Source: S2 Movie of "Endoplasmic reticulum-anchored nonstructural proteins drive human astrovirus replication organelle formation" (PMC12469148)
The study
The authors infect cultured human cells with human astrovirus 1 (HAstV1), a positive-strand RNA virus, and use fluorescence and electron microscopy to ask which membranes and viral proteins are involved in its replication.

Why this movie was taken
It is the mock-treated (no virus) control for a matching movie of HAstV1-infected cells. Huh7 human hepatoma cells were transduced with a lentivirus for mCherry-KDEL, a fluorescent protein localized to the ER lumen (shown in gray, single channel), and grown for 48 h before mock treatment. Live widefield epifluorescence imaging with a 40x air objective and autofocus, at 37°C and 5% CO2. One image every 20 min from 00:00 to 20:00, 61 frames; the printed clock is hours:minutes, given as time post infection (here, post mock treatment). One panel showing a single field. Scale bar 20 µm.

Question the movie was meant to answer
How do the distribution and shape of the ER marker behave over 20 h in cells that received no virus?

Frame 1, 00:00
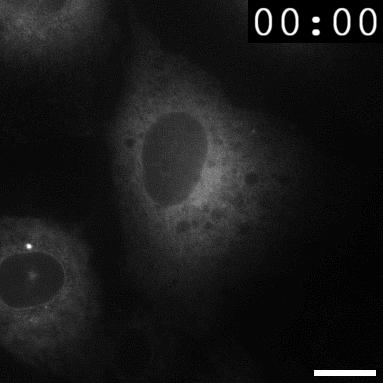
These Huh7 hepatoma cells carry mCherry-KDEL in the lumen of the endoplasmic reticulum, the continuous membrane system of nuclear envelope, sheets and peripheral tubules where secretory proteins fold and many lipids are made. In other work, KDEL receptors bind escaped KDEL proteins in the Golgi and COPI vesicles return them, so the marker reports where the lumen lies. Motors and microtubules constantly reshape this network, and positive-strand RNA viruses often rebuild such membranes into replication sites. With no virus here, the movie asks how much the ER rearranges on its own over 20 h.

At the start, the ER looks like that of interphase cells. In the central cell it surrounds a smooth oval nucleus that excludes the marker, is densest along one side of it, and thins toward the periphery, where the cell is probably flatter; widefield blur hides individual tubules. Round gaps of up to about 4 µm are organelles that displace the ER, probably lipid droplets or vacuoles. The neighbour shows a faint nuclear-envelope rim and a spot within the nuclear outline, possibly an envelope infolding. Its single intense punctum may be aggregated marker or mCherry persisting in a lysosome, so bright puncta alone need not mean infection.

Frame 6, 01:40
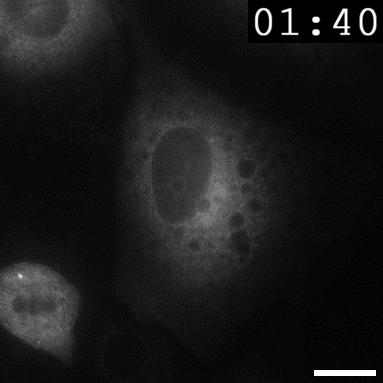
The neighbouring cell has entered mitosis, so its ER has been reorganized by the cell cycle, with no virus present. Its nucleus is still rimmed and oval at 01:20, but by 01:40 the envelope has broken down and the marker surrounds a dark bar about 14 µm long, probably condensed chromosomes aligned at or near metaphase. In other cells, mitotic kinases disassemble lamina and pores, and envelope membrane merges into ER that is kept off the chromosomes. The cell has also contracted and rounded, and its brighter signal probably reflects that greater thickness rather than new mCherry-KDEL. It was probably in late G2 at the start. Its intranuclear spot briefly resolved as a ring and vanished with the envelope, which supports an infolding.

In the central interphase cell, the dense ER beside the nucleus persists, while round gaps enlarge to about 5–6 µm. One at the nuclear edge grows in place for at least 40 min, from 00:40 to 01:20, and is then largely refilled with ER by 01:40; another in the outer ER is still enlarging. Slow growth followed by abrupt loss favours endocytic vacuoles over lipid droplets, although a gap leaving the focal plane would look the same and their identity is unproven.

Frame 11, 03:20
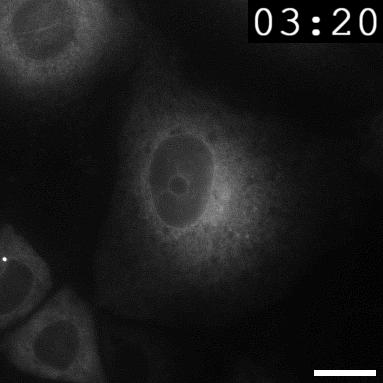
The dividing cell has completed mitosis, and both daughters have rebuilt interphase ER around new nuclei. It rounded further through 02:20, then appeared as two cells at 02:40, each with ER around an elongated dark zone, probably packed chromatin. By 03:00 smooth oval nuclei were established, and the daughters were spreading. In other cells, falling Cdk1 activity lets ER membranes wrap chromatin and re-form the envelope. The dimming as the daughters flatten supports thickness, not synthesis, as the cause of the mitotic brightness. The later rounding suggests that 01:40 may have been prometaphase rather than metaphase. A bright punctum persists in one daughter, so it was probably inherited whole.

In the central cell, most large gaps disappeared by 03:20 and the ER filled their places, again favouring labile vacuoles, although focus may contribute. Within its nuclear outline, a marker-rimmed disc grew from about 3 to 6 µm, with faint radiating lines; possibly a vacuole indents and creases the envelope.

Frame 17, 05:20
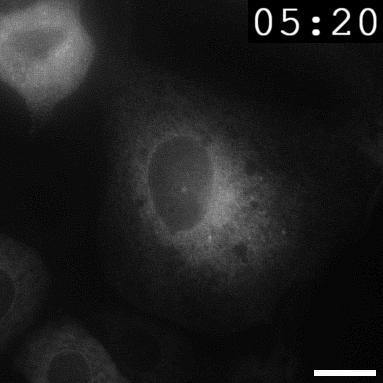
A second cell, the one beside the central cell, has entered mitosis, so uninfected ER undergoes this reorganization repeatedly as the population cycles. Its nucleus keeps a marker-bearing rim and linear envelope folds through 04:40. By 05:00 the rim is gone and the cell is contracting, leaving thin strands that are probably retraction fibres. By 05:20 it is compact and brighter, with ER crowded around an irregular dark zone that is probably condensed chromosomes in prometaphase. In other cells, dynein pulls on and folds the envelope before breakdown, but these folds were already visible at 03:20 and may be unrelated.

The central cell stays in interphase, its ER still dense on the same side of the nucleus. Its intranuclear disc shrinks to a spot by 05:00 while the rim stays intact, which fits a reversible envelope indentation, though focus may contribute. Large ER gaps return, so their loss at 03:20 was temporary. The earlier daughters keep spreading and dimming; the one with the punctum moves partly out of view.

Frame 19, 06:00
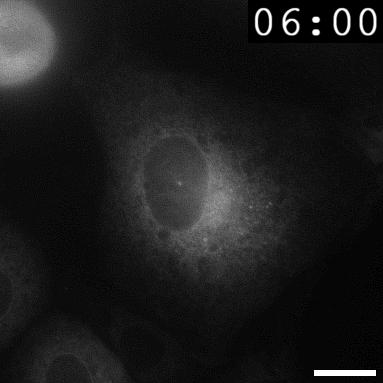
The second dividing cell has rounded up fully but not yet divided, so its ER is still in the mitotic arrangement. Its tapered tail is withdrawn by 05:40, leaving a smooth outline with bright ER around an elongated dark zone, probably chromosomes gathering into a plate. By 06:00 that zone is blurred, perhaps because the taller cell sits partly above the focal plane, so metaphase is likely but unproven. In other cells, cortical actomyosin tension and osmotic pressure drive this rounding, making room for the spindle. About an hour has passed since its rim was lost, similar to the time the first cell took to appear as two.

The central cell's ER keeps its one-sided density and intact nuclear rim. The gaps seen at 05:20 largely disappear, while another, about 3–4 µm wide, appears beside the nucleus by 06:00, continuing the local turnover. The intranuclear spot persists with a faint line again, consistent with a small remaining envelope fold. A few small puncta remain in the peripheral ER; one below the dense region has been there since about 04:00, so such marker-rich spots can last well over an hour without virus.

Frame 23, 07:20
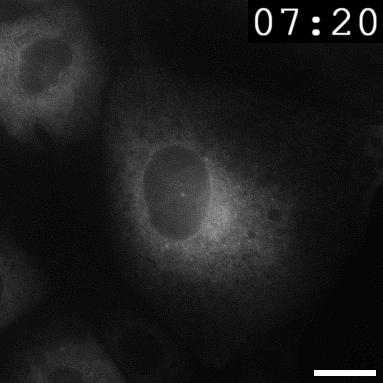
The second dividing cell has left mitosis and is rebuilding interphase ER around a re-formed nucleus. It stays compact and bright through 06:20, apart from a small protrusion, then spreads abruptly by 06:40, when a small dark nuclear zone appears. By 07:00 this zone is larger and lobed, and by 07:20 it is a smoother nucleus about 20 µm long, enclosed by ER, while the cell dims as it flattens. In other cells, resealed envelopes import proteins through new pores and draw membrane from the ER, allowing such expansion. Ragged protrusions at the free edge fit renewed adhesion and actin-driven spreading. Only one probable daughter is in view, so cytokinesis itself was not seen.

The central cell keeps its one-sided ER and intranuclear spot. Its gap beside the nucleus enlarges to about 4 µm at 06:20, is smaller and fainter at 06:40 and is gone by 07:00, when another about 4 µm wide appears in the outer ER, continuing vacuole-like turnover. A faint ring inside the dense ER at 07:00 is indistinct by 07:20, so it need not signify virus-induced remodelling.

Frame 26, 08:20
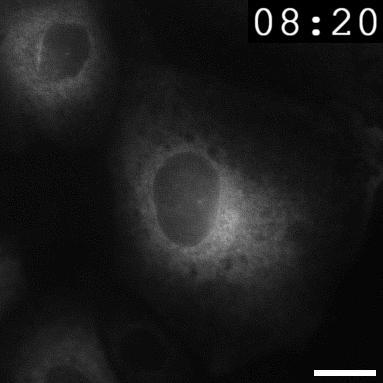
The daughter of the second division is settling into G1, its ER now a graded interphase network around a rounder nucleus. The ragged edge smooths out by 07:40, and the outer ER becomes fainter through 08:20, as expected if the cell keeps flattening. Its nucleus moves about 8 µm toward one margin in this hour, leaving the denser ER on the other side, so the daughter acquires a one-sided ER as well. A bright line appears along the ER-dense side of the nucleus at 07:40 and sharpens to about 10 µm by 08:20. It is probably an envelope fold or a steep wall seen edge-on, left as the new nucleus takes shape. A small intranuclear spot also appears, so such envelope-like features can recur in uninfected cells.

The central cell's nucleus shifts about 3–4 µm toward its dense ER, which stays beside it. A lower neighbour moves 2–3 µm the opposite way and the daughter's nucleus moves at a different angle, so field drift cannot explain this; it is probably cytoskeletal repositioning or migration. Gaps cluster in the outer ER at 07:40, spread by 08:00, and by 08:20 small ones lie around both ends of the nucleus, continuing the vacuole-like turnover. The intranuclear spot fades, though focus may contribute.

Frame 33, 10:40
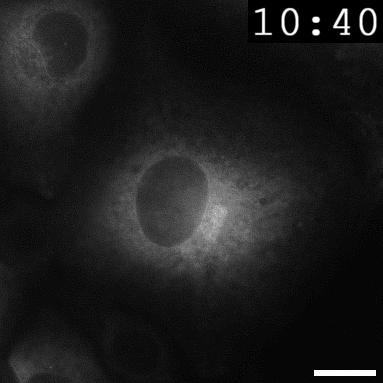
The central cell suddenly spreads toward the side opposite its dense ER, and its nucleus and juxtanuclear ER follow while it stays in interphase. From 08:20 to 10:00 the nucleus keeps creeping toward the patch side, by about 3 µm. Then, between 10:00 and 10:40, the opposite edge advances roughly 15–20 µm, ER fills the new cytoplasm, and nucleus and patch together move back about 7 µm as the nucleus rounds and tilts. Neighbours shift the same way by only a few micrometres, so drift explains only part; actin-driven spreading with nuclear repositioning is probable. The juxtanuclear ER, diffuse at 08:20, gradually condenses by 10:00 into a sharper patch about 10 µm long, perhaps packed sheets near the centrosome, though cell thickness or focus could contribute. The intranuclear spot, still visible at 09:40, is gone by 10:00. A gap present at 10:00 reaches about 4 µm at 10:20 and disappears by 10:40, continuing the vacuole-like turnover.

The second division's daughter loses its bright line as its nucleus becomes concave on that side, with ER filling the hollow. This supports a steep or folded envelope, possibly indented by a centrosome-centred organelle cluster. An ER-rich margin also brightens in another neighbour by 10:40, perhaps as that edge retracts and thickens. None of this requires virus.

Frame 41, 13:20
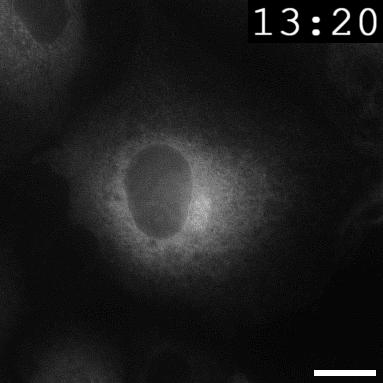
The central cell withdraws the sheet it had spread toward the side opposite its dense ER patch, while its nucleus moves into that side. The thin, ER-bearing sheet is already broad at 11:20 and still reaches about 45 µm from the nuclear centre at 12:20, and the nucleus meanwhile stays nearly in place and becomes more upright and oval. From 12:40 the edge becomes pointed and draws back about 10 µm by 13:20, as nucleus and patch advance about 5 µm toward it and ER on the patch side draws in. The cell is thus rounding up between its two ends, its body moving forward as its front collapses; actomyosin contraction is probable, and sustained migration is not shown. In other cells, ER tubules follow microtubules into such lamellae. Neighbours move by different amounts and in different directions, so field drift alone cannot explain this.

The patch keeps its size and place beside the nucleus, which supports a stable organizing site, perhaps centrosomal. Small gaps still come and go.

The second division's daughter replaces its nuclear hollow with a tapered end, so that indentation was reversible. The lower neighbour's ER-rich margin is lost and its nucleus blurs by 13:00; rounding toward mitosis is possible, but it may simply be out of focus.

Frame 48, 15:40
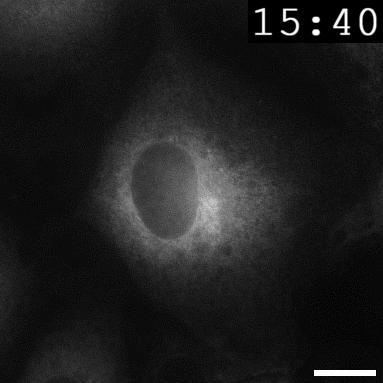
The central cell gives up its protrusion on the side opposite the ER patch and spreads elsewhere, so its protrusions are being remodelled without sustained migration. The pointed remnant is gone by 13:40, and that flank is smoother and drawn in by 14:40. Faint ER meanwhile fills a new, tapering extension beyond one end of the nucleus, clearest from 15:00, and the margin beyond the other end also spreads from about 14:40. Actin probably drives the spreading, with ER following along microtubules. The nucleus drifts back about 2 µm toward the patch side, and the patch moves with it, further support for a stable, perhaps centrosomal, organizing site.

Gaps appear at one nuclear end at 13:40, then beyond the other by 14:20, beside one about 4 µm wide that lasts through 15:00 and is gone by 15:20, again vacuole-like. The second division's daughter moves largely out of view. No compact, bright mitotic cell emerges among the lower neighbours, so the earlier nuclear blurring was more likely defocus than rounding.

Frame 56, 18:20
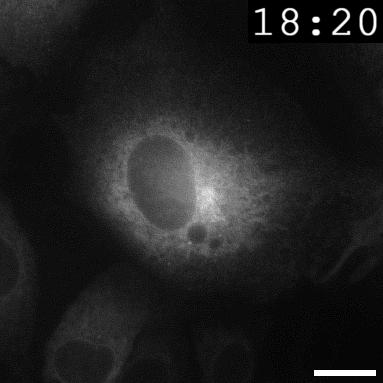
The central cell is accumulating and enlarging compartments that push its ER aside, while its perinuclear organization holds. A gap at one end of the nucleus, seen from 16:00, keeps its place until 17:40 and widens to about 4–5 µm, so such organelles can last well over an hour. By 17:20 a separate gap is forming between that end and the dense ER patch; both are present at 17:40, the first is gone by 18:00, and the second reaches about 6 µm by 18:20, with a smaller companion. Fusion of endocytic vacuoles would fit this growth, but no merger is resolved and coalescing lipid droplets remain possible. Smaller gaps line the opposite flank by 17:20, and most have gone by 18:20.

From 17:20 the flank opposite the patch spreads about 4–5 µm, and the nucleus and patch shift about 3 µm the same way together, again fitting a stable organizing site. The tapering extension broadens and loses its point, and the lower margin draws in, so those protrusions too were temporary.

The lower neighbour now shows an intact nuclear rim, as expected in interphase, which supports defocus rather than mitosis. ER-filled processes in the neighbour on the patch side probably reflect its own remodelling.

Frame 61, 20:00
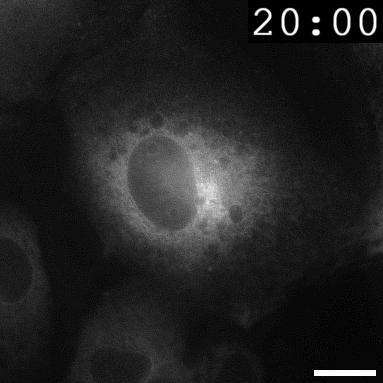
The central cell ends the 20 h with its interphase ER organization intact, while the organelles that displace the ER keep turning over. The 6 µm gap between nucleus and patch has largely been replaced by ER at 18:40, so the enlargement noted at 18:20 did not continue. Movement out of focus, fusion or shrinkage could explain the loss. Another gap, on the far side of the patch, appears at 18:40, keeps nearly the same place and grows to about 4–5 µm by 20:00. From 19:20 more gaps appear around the opposite flank, and by 20:00 they cluster at one nuclear end. Some compartments thus last over an hour and others under 20–40 min, which fits vacuoles, probably endocytic, better than inert droplets.

A small marker-rimmed ring, about 2 µm wide, holds its place within the nuclear outline from 19:20 to 20:00, with a second near the other end by 20:00; both are probably shallow envelope indentations. The nucleus and patch barely move. A brighter, lobed tip forms on the flank opposite the patch from 18:40 and fades by 20:00, possibly a ruffle, while the lower margin spreads again. A lower neighbour shifts about 10 µm, consistent with migration.

Without virus, then, division, vacuoles and motility repeatedly reshape this ER, but the central cell's graded, one-sided distribution persists. Infection-specific remodelling would have to stand out against that background.

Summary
MCherry-KDEL fills the ER lumen, including the nuclear envelope, so it reports how this continuous membrane system is arranged as the cytoskeleton, cell cycle and other organelles act on it. The central cell stays in interphase for 20 h, its ER rimming the nucleus, densest on one side and thinning outward. That dense region gradually tightens into a patch by about 10:00 and remains about 15 µm from the nuclear centre as both move. The cell spreads 15–20 µm toward the opposite side between 10:00 and 10:40, withdraws that sheet after 12:20, and extends elsewhere around 15:00. Round organelles, probably vacuoles, repeatedly displace the ER.

Two neighbours divide. The first loses its nuclear rim by 01:40, appears as two cells at 02:40 and has rimmed nuclei by 03:00. The second loses its rim by 05:00, rounds by 05:40–06:00 and rebuilds ER around a nucleus by 07:20, although only one probable daughter is visible. Dividing cells brighten as they round and dim as they spread, which fits changing thickness better than changing marker synthesis.

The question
Without virus, the ER marker keeps a graded perinuclear distribution in the interphase central cell, while local density, gaps and outline fluctuate. Frames 00:00, 08:20, 13:20 and 20:00 show this. The signal within 30 µm of its nucleus rises about 1.7-fold over 20 h; continued marker production is likely, but ER entering that area or drifting illumination could contribute. Once the patch has formed, its brightness relative to the surrounding ER changes little. The largest rearrangements are mitotic and reversible (01:40–03:20; 05:00–08:20). In the matching infected movie, by contrast, perinuclear ER breaks into coarse bright clumps from about 12:00; no cell does so here. The answer is clear for coarse distribution in this field but only partial overall: one cell is followed throughout, and widefield blur hides tubules and sheets.

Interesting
The dense patch stays beside the nucleus as both move, suggesting a centrosome-linked organizing site; some signal could be marker cycling through the Golgi. In other human cells, the ER protein CLIMP63 binds centrosomal microtubules, and losing another microtubule binder, p180, gathers perinuclear ER to one side of the nucleus (PMC8732269). Persistence is well supported, identity is not. Co-imaging pericentrin and GM130, then depolymerizing microtubules with nocodazole, would test this.

Round gaps often grow in place for 40 min or more, then vanish between frames; one lasted from 16:00 to 17:40. Endocytic vacuoles seem likelier than lipid droplets, with moderate confidence, because focus may hide some. Fluorescent dextran, LAMP1 and BODIPY with faster confocal stacks would distinguish them.

Marker-positive spots and rings recur within nuclear outlines (a disc at 03:20; rings at 20:00). They may be envelope invaginations. In other work, Huh7 cells given oleic acid form nuclear lipid droplets within such invaginations (PMC6349838), so a droplet core is possible. Confidence is low, since structures above or below the nucleus would look similar. Confocal stacks with lamin B1 and a lipid dye, or correlative electron microscopy, would decide.

